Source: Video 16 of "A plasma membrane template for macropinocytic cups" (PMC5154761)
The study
The authors image Dictyostelium discoideum cells to ask how actin, its regulators and the signalling molecules PIP3, Ras and Rac are organised at the plasma membrane when cells make cups to take up fluid, and compare non-axenic wild-type strains with axenic laboratory strains, which lack the RasGAP NF1.

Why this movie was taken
It shows the non-axenic wild-type strain NC4, which has intact NF1, as the counterpart to a similar movie of the axenic strain Ax2. Cells were washed free of nutrients and left to develop on their own under non-nutrient buffer. Single panel: fluorescence of a PIP3 marker (green; the exact construct is not stated for this movie) overlaid on the trans-illuminated image (grey). Confocal time-lapse, focused on the basal membrane, where cells meet the substratum. The printed clock runs from 00:00:00 to 10:10:00, apparently h:min:s, so about 2 min per frame over 306 frames. No scale bar is visible. The strain is not labelled in the frames and is taken from the caption.

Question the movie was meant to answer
How is the PIP3 marker distributed at the basal surface of wild-type cells, and does this change during starvation?

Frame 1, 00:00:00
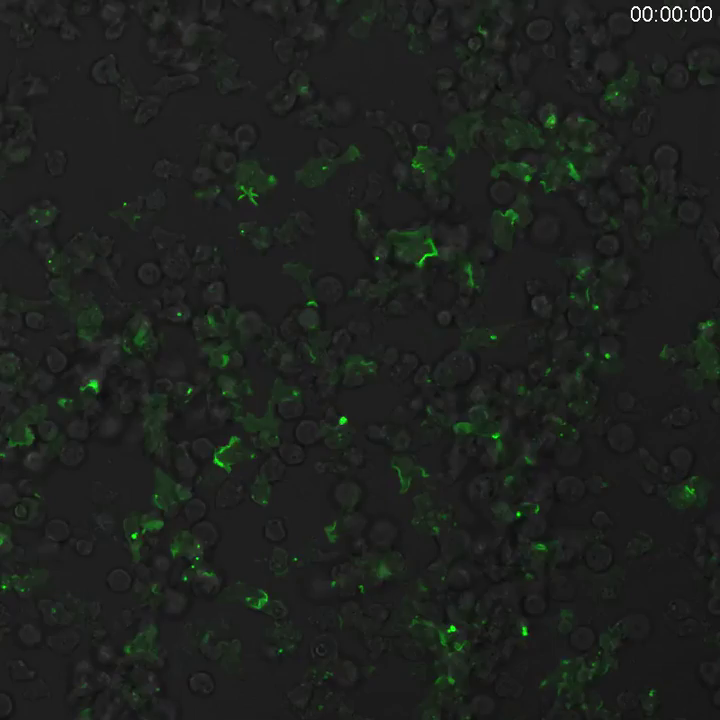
These are solitary *Dictyostelium* amoebae crawling on a surface, just after being washed free of food. From other work, active Ras stimulates PI3-kinase to make PIP3 in the plasma membrane. A patch of Ras and PIP3 can then act as a template, with Rac and the SCAR/WAVE complex driving actin polymerisation around its border, so that a ruffle rises into a cup and closes around fluid. NF1 switches Ras off. NC4 retains it, so its patches are expected to stay smaller than in axenic strains, which lack it. Starvation also starts development, in which cells normally begin cAMP signalling, polarise and aggregate; the movie tests whether basal PIP3 changes over that period.

At the start, the cells are mostly separate or loosely clumped and irregular in outline, with no aggregation streams. In labelled cells, PIP3 is already locally concentrated: the marker forms spots, short arcs and thin lines, often along one margin, including a jagged edge and a star-like figure, over a dim, flat footprint. Broad bright patches filling the basal surface are not evident. The edge lines are probably ruffles or protrusions, and the spots could be small cups or vesicles; one frame cannot distinguish them. Many rounded cells look dark, perhaps because they express little marker or adhere poorly at this focal plane.

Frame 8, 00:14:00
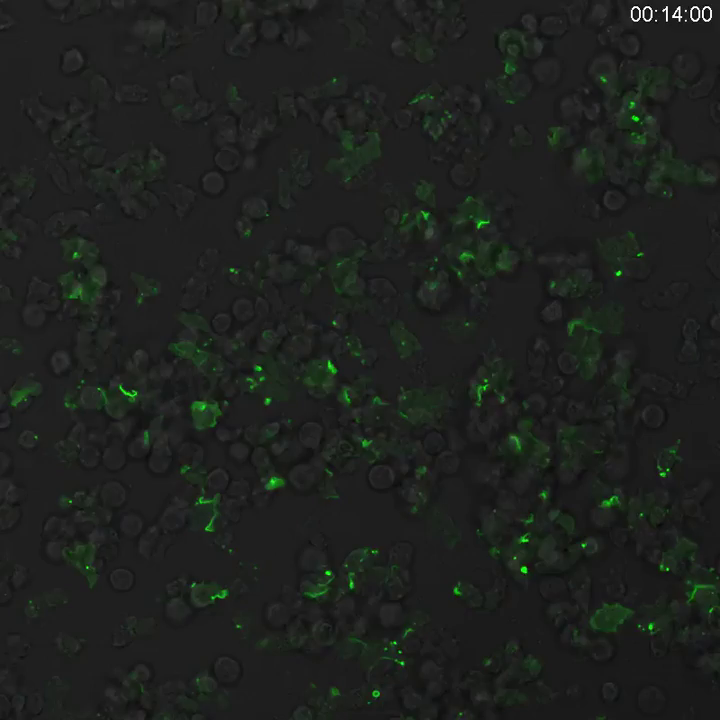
The PIP3 system keeps working in much the same way, with local domains forming and dissolving while the amoebae crawl and regroup. Clumps and gaps between cells are rearranged within minutes, and the star-like figure and jagged edge seen at the start are not recognisable 2 min later. New arcs, edge lines and spots appear in other labelled cells, so the overall pattern persists although its individual structures do not. This fits an excitable system in which Ras and PI3-kinase build PIP3 locally and PTEN and other phosphatases remove it, but cells move too far between frames to measure any one domain's lifetime.

A few small rings with dark centres, including one near the lower edge now, show that some marker outlines hollow structures. They are probably small cups cut across or newly closed vesicles, though closure itself is not seen. Broad basal patches and aggregation streams are still absent, as expected this early in starvation.

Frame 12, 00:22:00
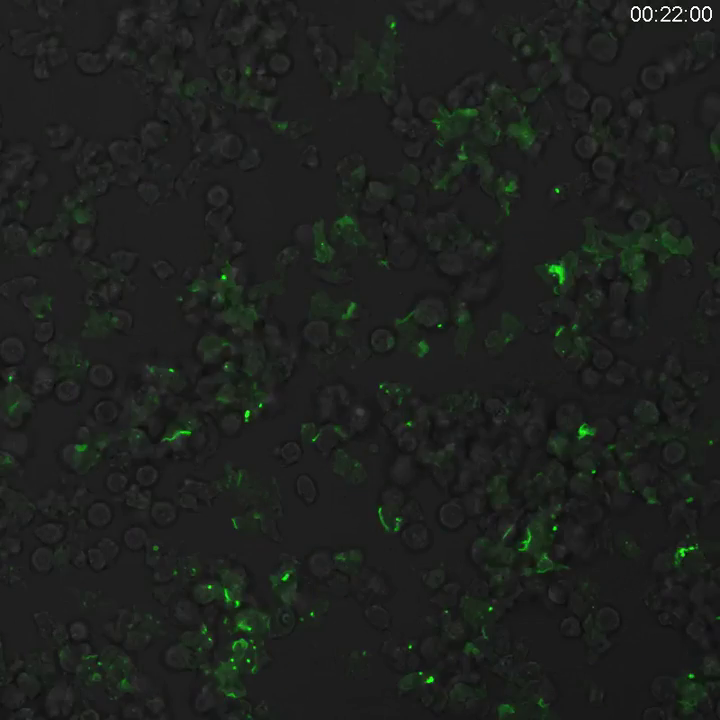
The amoebae are still making small, short-lived PIP3 domains, with no clear shift in behaviour over these 8 minutes. Clumps keep breaking up and reforming, and each frame shows a fresh set of domains. Now these include a curved line along the margin of a rounded cell facing open space, compact bright patches on a few cells, and scattered spots. Even the patches occupy only part of a cell's dim footprint, consistent with intact NF1 confining active Ras, though this movie alone cannot show that NF1 is the cause.

Neighbouring labelled cells differ in pattern and brightness, so the domains probably arise within each cell rather than from a shared cAMP pulse; a response lasting seconds could be missed at this sampling. The edge signals fit ruffles or protrusions. Some spots and small rings could also be phagocytic cups or phagosomes around leftover bacteria, since non-axenic strains are normally fed bacteria. No cells have lined up into streams.

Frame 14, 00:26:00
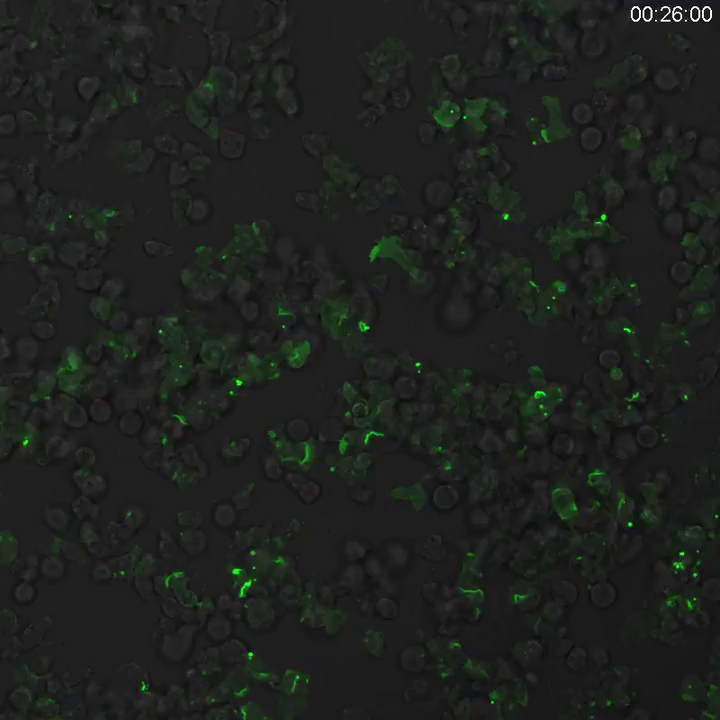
The amoebae are still making small, brief PIP3 domains, with no clear sign of a developmental change. The domains seen at 22 min cannot be matched to those 2 or 4 min later, so turnover and cell movement still outpace the sampling.

Some cells show how PIP3 relates to cell shape. One elongated cell beside a gap now has a broad end where the marker is brightest, tapering to a dim tail. The broad end is probably its front, though its direction of travel cannot be followed. Such polarity also occurs in growing cells, so it need not mean chemotaxis to cAMP, and neighbours show no common orientation.

Other cells carry sharp lines along an edge or across their footprint, probably ruffles or folds seen edge-on, or contacts with neighbours. A small arch with spots beside it could be an open cup near recently internalised vesicles, but no uptake is seen. Cells remain loosely clumped without streams.

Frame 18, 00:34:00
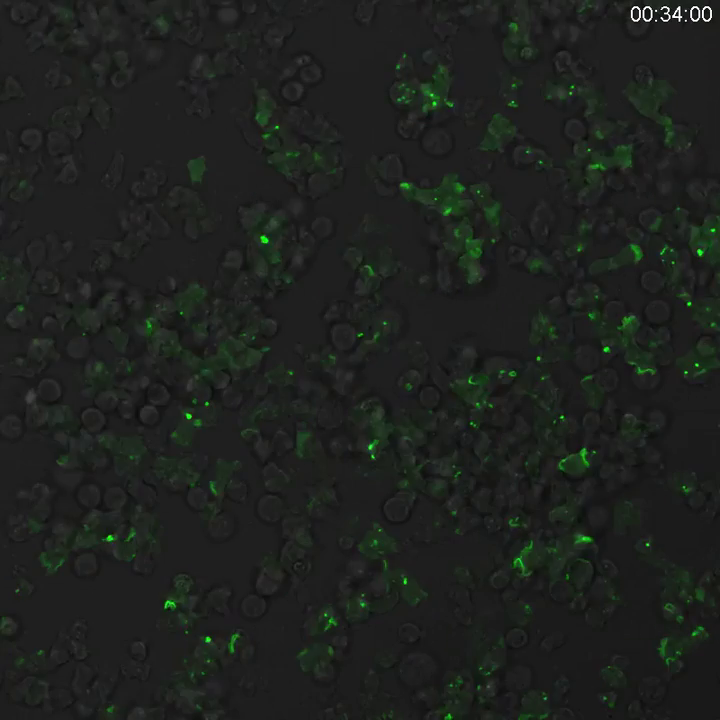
The amoebae still make small, transient PIP3 domains, and these 8 minutes show no clear developmental shift. Clumps dissolve and regroup between frames, with no streams or common orientation.

One elongated cell beside a rounded neighbour now has a smooth PIP3 band capping one end and a dim body behind it. This again suggests a single dominant front, probably where Ras and PI3-kinase activity is concentrated, though the cell cannot be followed to confirm its direction. Another cell carries the marker around much of its angular border, so PIP3 is not always confined to one pole. Tiny rings in the central clump could be small cups or new vesicles.

At 32 min a few flattened cells glowed fairly evenly across their footprints. That could be a broad basal PIP3 domain, but high marker expression or close adhesion in the focal plane would look similar, and the cells cannot be identified 2 min later. It therefore does not establish large, sustained patches in NC4.

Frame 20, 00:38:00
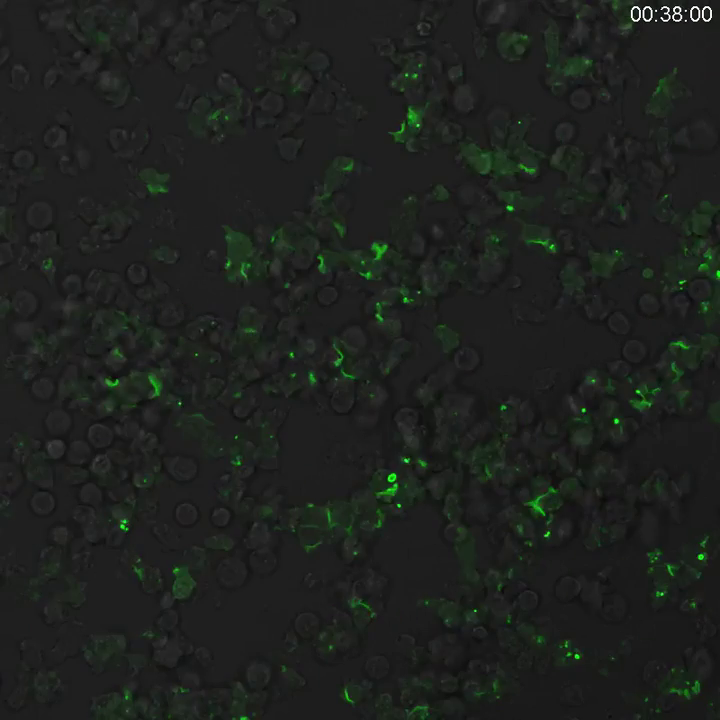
The amoebae keep building and dismantling small PIP3 domains, and one now gives the clearest sign yet of a cup or vesicle. Within the central clump, the marker forms a sharp, closed ring around a dark centre, beside a bright edge line in the same cell or its neighbour. No matching ring is evident there 2 min earlier. From other work, PIP3 lines a macropinocytic cup and stays on the vesicle only briefly after closure, so this is probably a cup cut across or a very young macropinosome. A phagosome around a leftover bacterium would look similar, and closure itself falls between frames.

Another cell carries branching PIP3 lines, probably ruffles that meet or folds where cells touch. A compact bright patch in that area at 36 min cannot be found now, which again argues against long-lived basal patches. The clumps have regrouped without forming streams, so there is no visible sign of aggregation.

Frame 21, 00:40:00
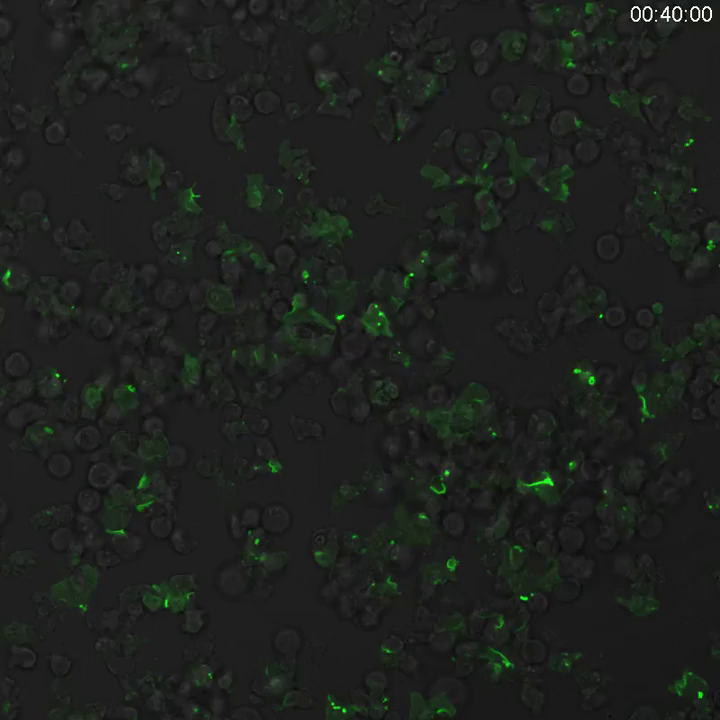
The amoebae have replaced almost every PIP3 domain in 2 minutes, still without a visible shift towards aggregation. The sharp ring in the central clump can no longer be found. That would fit phosphatases stripping PIP3 from a new vesicle within a minute or so, as known from other work, but its cell has probably moved too, so this is not a measured lifetime.

Similar structures now appear elsewhere: an open hook with a spot beside it, and a small ring next to bright spots in another cell. The hook is probably a cup cut through its wall and the ring a cup or young vesicle, but they lie in different cells and are not successive stages of one uptake event.

One cell concentrates PIP3 in a tapering line along a single edge, with a dim footprint behind, probably a ruffle. Other flattened cells show only a faint, even signal, more likely unbound marker than a broad PIP3 patch. Clumps have regrouped without streams.

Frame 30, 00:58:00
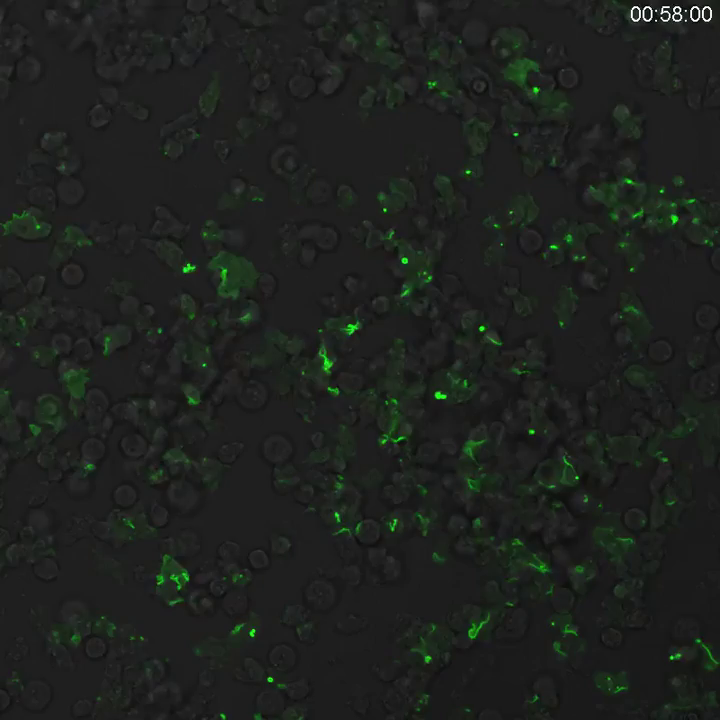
The amoebae still build small, short-lived PIP3 domains over these 18 minutes, without streams or a common orientation. Sharp lines and spots look more numerous at 58 min than at 56 min, but a single frame cannot separate a real rise from ordinary fluctuation or focus.

One dim, labelled cell in the central clump barely moves and can probably be followed from 40 to at least 52 min by a round body within its outline. PIP3 marks one side at 48 min and the opposite side at 52 min, so this cell appears to shift its domains while staying in place; turnover is not just cells moving between frames. The round body lacks a bright PIP3 rim. It could be an old vacuole that has lost PIP3, or a rounded cell overlapping it.

Now a broad, flattened cell carries only a short PIP3 arc, another has a spiky bright margin, and tiny rings elsewhere probably mark cups or new vesicles. PIP3 remains local, not spread across whole footprints.

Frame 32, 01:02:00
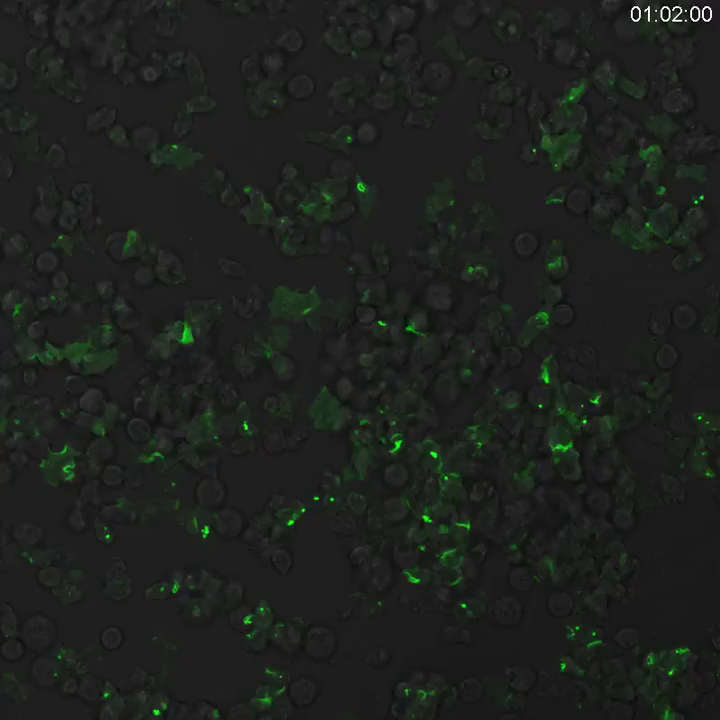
The amoebae keep renewing small PIP3 domains, and the abundance seen at 58 min carries through to 62 min. About 60 bright lines and spots are present in each of the three frames, though they are smaller at 60 min and larger again now. Counts have swung this widely within minutes before, so this need not be a developmental step; focus could also contribute.

A broad, flattened cell beside a gap may be the same one across all three frames, though the match is tentative. If so, it loses its short PIP3 arc by 60 min, shows an even signal with a spiky margin, then carries a new short line now. Its footprint dims meanwhile, so the even glow is not a stable basal patch; changing adhesion or focus could also explain it.

An elongated cell elsewhere contains a sharp ring, probably a cup or young vesicle. A few labelled cells form a loose file, some brightest at the same end, but with no such file 2 min earlier, this could be chance and is not yet a stream.

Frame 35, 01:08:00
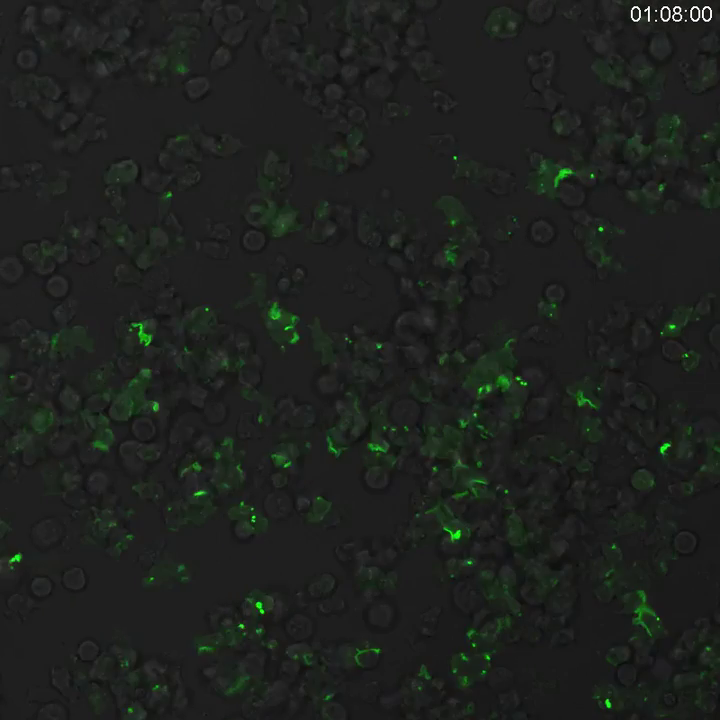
The amoebae keep forming PIP3 domains at scattered sites and losing them within minutes, with no visible move towards aggregation. The loose file of labelled cells seen at 62 min is gone by 64 min. Another row of bright spots and cells at 66 min has also gone now, so these alignments were probably chance passing contacts rather than early streams.

Single cells can evidently support several domains at once. One cell below the central clump now carries separate PIP3 spots around its margin, and a broad, flattened cell has patches clustered along one side while most of its footprint stays dim. This suggests that local Ras and PI3-kinase activity has not settled into one stable front in these cells.

Another structure, nearly the size of a small cell, has a thin PIP3 outline around a dark interior. It could be a large cup cut across, but a ruffling cell border or membrane wrapped against a neighbour is equally plausible. Thin, straight lines in the clump likewise fit ruffles or cell contacts.

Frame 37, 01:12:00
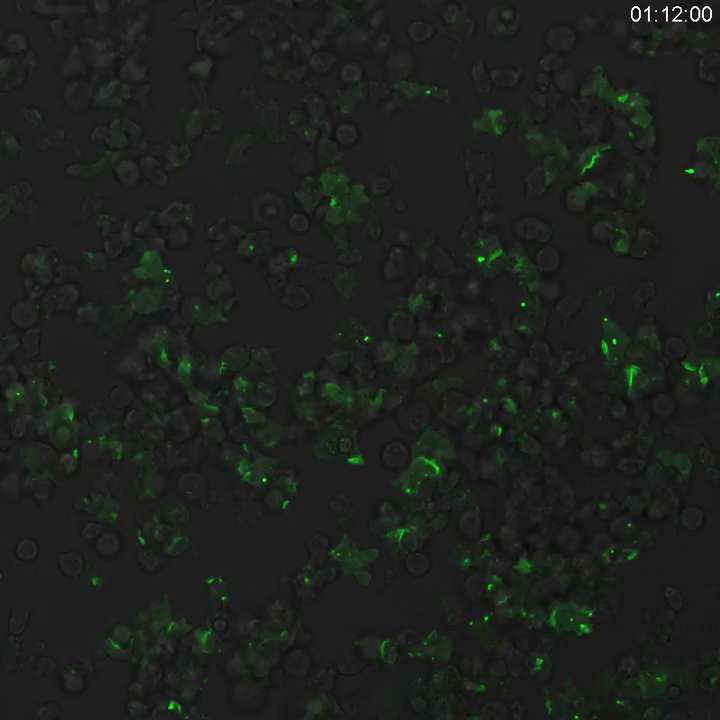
The amoebae still renew their PIP3 domains faster than the sampling, without streams or a shared orientation. The thin outline nearly the size of a small cell at 68 min is gone by 70 min, so it was short-lived or its cell moved away; a large cup remains unproven.

At 70 min an angular cell beside a gap carries PIP3 at its corners, brightest on one side, over a moderate, even footprint. Its corners probably mark several competing protrusions, but it cannot be identified 2 min later, so the footprint signal is not evidence for a lasting basal patch.

Now one dim cell at the edge of the central clump has a bright PIP3 wedge at one tip, while round bodies within its outline lack a bright rim. The wedge is probably a small protrusion. The bodies could be older vacuoles or phagosomes that have lost PIP3, though overlapping material is possible. Another cell has a sharp line across its footprint, probably a ruffle or cell contact.

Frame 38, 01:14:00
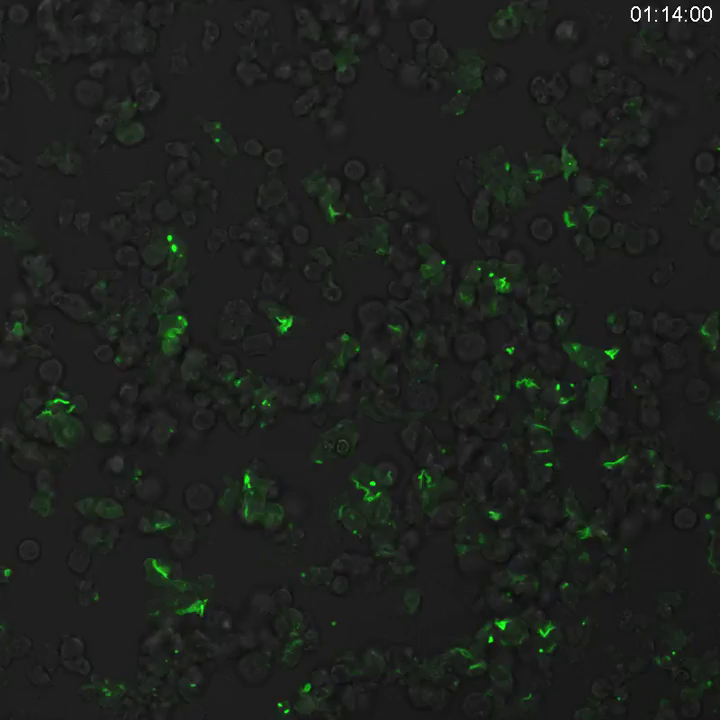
The amoebae still renew PIP3 locally, and one nearly stationary cell shows this turnover directly. The dim cell at the edge of the central clump, recognisable by the round bodies within its outline, has lost the bright PIP3 wedge at its tip within 2 min. Only a small spot now marks the opposite end. Phosphatases have probably cleared the wedge as its protrusion retracted, although a tip lifting out of focus would look similar. The round bodies still lack a bright rim, as expected of old vacuoles, but overlapping material remains possible.

Elsewhere, a jagged, folded PIP3 line with a spot beside it is probably a ruffle near a small cup or vesicle. Several short, nearly parallel lines within the clump could be ruffles or successive cell contacts, and do not show a stream. One elongated cell has only a moderate, fairly even footprint, so elongation alone does not indicate a strong PIP3 front. Sharp lines look plentiful, but such counts have fluctuated before.

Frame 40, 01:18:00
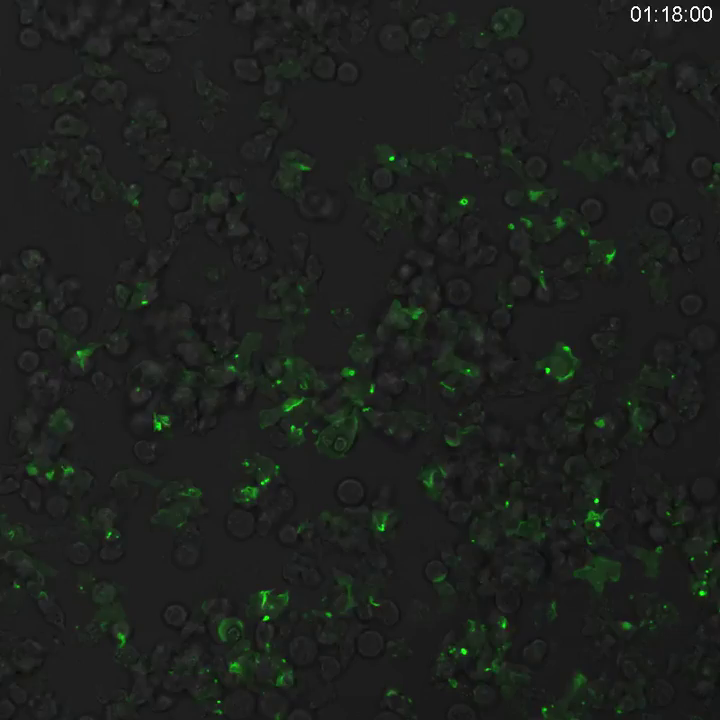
The amoebae keep switching PIP3 on at new sites, and the nearly stationary cell at the edge of the central clump has moved its domain again. Its small spot at the end facing away from the clump is gone by 76 min, when a short PIP3 patch marks the opposite tip. By now that side is drawn out into a taper touching neighbours, with only a thin line along the margin and a brighter footprint. This suggests that competing domains are exploring different sides, though wider adhesion or focus could explain the footprint change. Its round body still lacks a bright rim.

A second labelled cell, near the lower edge, stays put from 76 to 78 min while its footprint brightens in a crescent around a similar body. The body is already inside at 76 min, so the crescent is probably marker-filled cytoplasm or basal membrane displaced around it, not a cup engulfing it.

An isolated angular cell carries several edge spots, and a tiny closed ring elsewhere is probably a cup or young vesicle. A star-shaped cell glows almost evenly, but cannot be followed back. No streams have formed.

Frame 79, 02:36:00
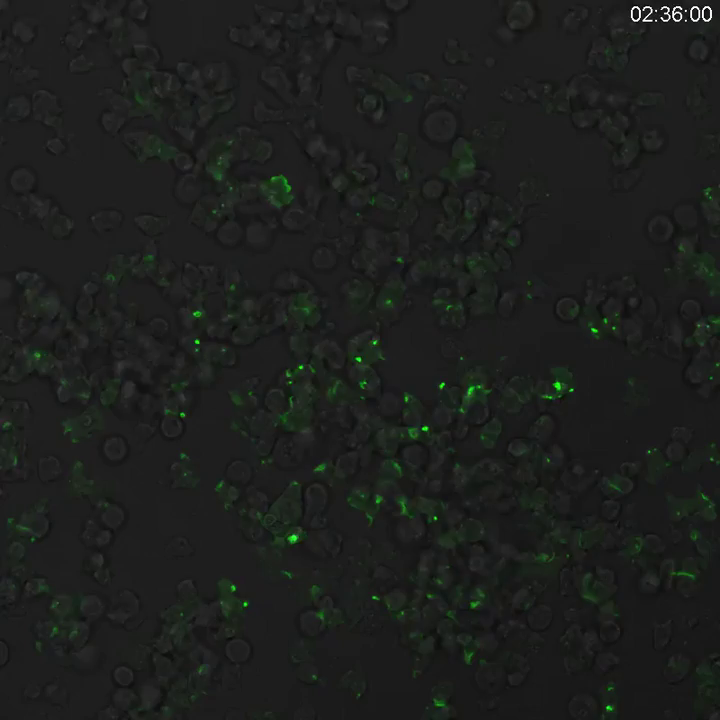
The amoebae still renew small, local PIP3 domains after more than two and a half hours of starvation, with no lasting streams or shared front. Clumps and gaps are rearranged, and a loose diagonal file of cells at 130 min has gone by 144 min. Bright lines and spots have become fewer, averaging about 36 per frame in the last half hour against about 52 in the first 80 min. The labelled footprint in focus has shrunk by about a third as well, so this more likely means fewer labelled cells at the basal plane than less PIP3 per cell.

The labelled cell near the lower edge can be followed at intervals by its round body to at least 134 min. It rounds up, spreads into an angular, fairly even footprint, then moves its PIP3 between sites: two sides at 126 min, two tips at 130 min and another margin at 134 min. This second slow-moving cell therefore also lacks one settled front. Its body persists without a lasting PIP3 rim, as expected of an old vacuole or inclusion.

Now an isolated, lobed cell in the upper clumps carries PIP3 around much of its border. Its scalloped margin probably reflects several protrusions or ruffles, although its brighter footprint leaves a broader basal domain possible in this cell.

